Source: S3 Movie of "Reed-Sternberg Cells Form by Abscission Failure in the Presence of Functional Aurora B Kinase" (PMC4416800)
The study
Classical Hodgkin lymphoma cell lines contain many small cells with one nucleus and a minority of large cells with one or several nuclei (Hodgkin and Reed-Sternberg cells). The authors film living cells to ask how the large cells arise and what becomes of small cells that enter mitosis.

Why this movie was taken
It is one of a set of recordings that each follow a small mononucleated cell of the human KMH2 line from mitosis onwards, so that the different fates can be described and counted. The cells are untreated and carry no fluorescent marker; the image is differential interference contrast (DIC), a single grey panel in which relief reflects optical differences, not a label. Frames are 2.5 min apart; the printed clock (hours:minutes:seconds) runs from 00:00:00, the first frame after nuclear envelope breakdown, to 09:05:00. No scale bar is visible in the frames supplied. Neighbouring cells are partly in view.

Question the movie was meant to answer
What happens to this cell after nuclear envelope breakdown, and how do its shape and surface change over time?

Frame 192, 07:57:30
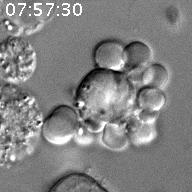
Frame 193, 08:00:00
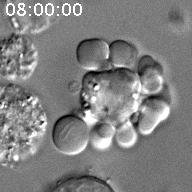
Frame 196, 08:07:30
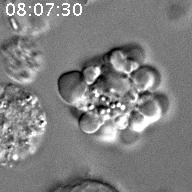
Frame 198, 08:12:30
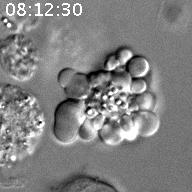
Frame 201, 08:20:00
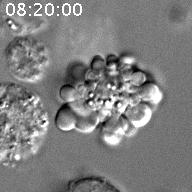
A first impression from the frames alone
Death may start by moving volume into blebs, with most of the net volume loss coming later. At 07:57 the core is about two-thirds of the former diameter, which for a sphere is only about a third of the volume. About ten clear spheres and some out-of-focus lobes surround it, and together they could hold much of the missing volume. The outline of the whole cluster is widest around 07:57 to 08:00. It then tightens to roughly the former cell diameter by 08:32 to 08:47, although the core is still crowded with blebs. The frames show the sizes. The inference is that the abrupt 'shrinkage' is first a hydraulic transfer of cytosol driven by contraction, and that ion and water loss (apoptotic volume decrease, established in other cells) dominates only about half an hour later. The notes treat the contraction as a single switch.

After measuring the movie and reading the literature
Dying cell first empties into its blebs
In the one lymphoma cell filmed dying in mitosis, the body shrank to about a third of its volume in some 15 minutes while large blebs filled with fluid no denser than before, and signs that the blebs then lost water became clear only about 20-25 minutes later.

Two things should come first. This is one death in one movie: none of the four other movies opened shows a followed cell dying in the frames sampled. And a simulation made after my first draft removed part of the evidence for the later volume loss.

What is seen. After more than seven hours of ordinary blebbing the cell body falls from 86 to 57 pixels across between 07:40 and 07:57, so a sphere would keep 29% of its volume. At the same time large clear blebs fill. Those visible in the focal plane hold about 71% of what the body had lost at 07:52:30 and about 42% at 07:57-08:00. Blebs above and below are missed. Taken literally, body plus visible blebs already lacks about 43% by 07:55-08:00, which speaks against a volume-neutral start, but the same sum rises 20% within one frame and cannot date the loss.

A second measure uses optical density. The DIC slope across a bleb was 46-56 from 07:47 to 08:00, the same as in live blebs (48-61), then 63, 73, 87 and over 100 from 08:22; a neighbour and the background stayed constant. Simulated blebs of constant density give 46-56 when separate but 71-77 when they crowd around the core. Since crowding only raised the estimate, the low early values stand: bleb fluid is not markedly concentrated at first. The rise to 73 does not count as condensation. The later 87-114 exceeds the artefact, so some condensation by 08:15-08:22 is likely. Against it, the few unclipped late fits are 62, 87 and 63, overall contrast rises only 1.27-fold, and integrated optical mass falls late, which clipping can imitate. I put the gain at roughly 1.3- to 2-fold.

So the first half of the reader's idea is supported: early shrinkage of the body is to a large extent transfer into blebs. The second half, that most net loss comes later, is only moderately likely (about 60%), and its timing is not fixed. The outline does widen and tighten, but does not measure volume. Contraction and ion efflux are untested.

The source paper counts deaths and shows five stills; its other figures are unrelated. Bleb filling without change of total volume is measured in germ cells, and blebs as a water reservoir in apoptotic cells are already proposed. What is left as new is a possible sequence over minutes in one mitotic death; 3D or dye-exclusion volumes in several cells would decide it.

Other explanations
A. Transfer plus substantial net loss already by 07:57 (the stated refuter, in part). For: visible sum falls to about 57% by 07:55-08:00. Against: that sum is a lower bound, 79% is still visible at 07:52:30, and bleb contrast is not raised, though the core could lose water without the blebs showing it. About 25%.
B. No net loss to 08:47; only packing and stacking change. For: simulation shows stacking raises apparent contrast by about 50%; unclipped late fits 62-87; late silhouette near live size. Against: measured 87-114 goes beyond simulated stacking. About 12%.
C. Focus or display gain as sole cause of the contrast rise. Against: neighbour and noise flat. Clipping lowers strong contrasts. About 3%.
D. Blebs swell by taking up water, as in necrotic blebbing. For: contrast slightly low (46) at 07:47-07:55. Against: p=0.24 and the body shrinks at the same time. Minor component only, under 5% as main cause.
E. One driver for both steps (contraction pressing fluid into blebs and water out, as in the reverse-osmosis model): compatible, not separable here.

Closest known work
NEAREST, opened: PMC7644884, reverse-osmosis model of apoptotic shrinkage. It says shrinkage does not occur in actively blebbing cells, presumably because blebs are an internal reservoir for water (citing Kasim 2013, Gibbons 2016, which I did not open), and draws water squeezed into blebs. Same: transfer into blebs instead of loss. Left as new: a within-cell sequence over minutes, in a mitotic lymphoma death, n=1, second step only moderately supported.
Opened: PMC6391022, zebrafish germ cells: 3D imaging shows bleb inflation is redistribution with no change in total volume. Same first step; living cells, no later loss.
Opened: PMC3901126, shrinkage of apoptotic cells before fragmentation in an early caspase-independent and a late caspase-dependent phase over hours; includes B-lymphoma lines. No blebs; implies volume loss may precede the stage filmed here.
Abstract only: PMC3430301, shrinkage within minutes of staurosporine in HeLa; PMC8087448, ROCK1 cleavage needed for forceful contraction and blebbing.

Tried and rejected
Silhouette as volume: rejected. Ellipsoid sum as total volume: lower bound only, rises 20% in one frame. Sphere-slope fit on hand ellipses: too noisy, some negative. Automatic slope fit as proof of condensation from 08:02: rejected after simulation, since overlapping blebs at constant density give 71-77 for a true 50. Late fall of optical mass as loss of material: not claimed, clipping can imitate it. Absolute volume from mass divided by contrast: not claimed. Single change point at f199: not claimed, scatter too large.

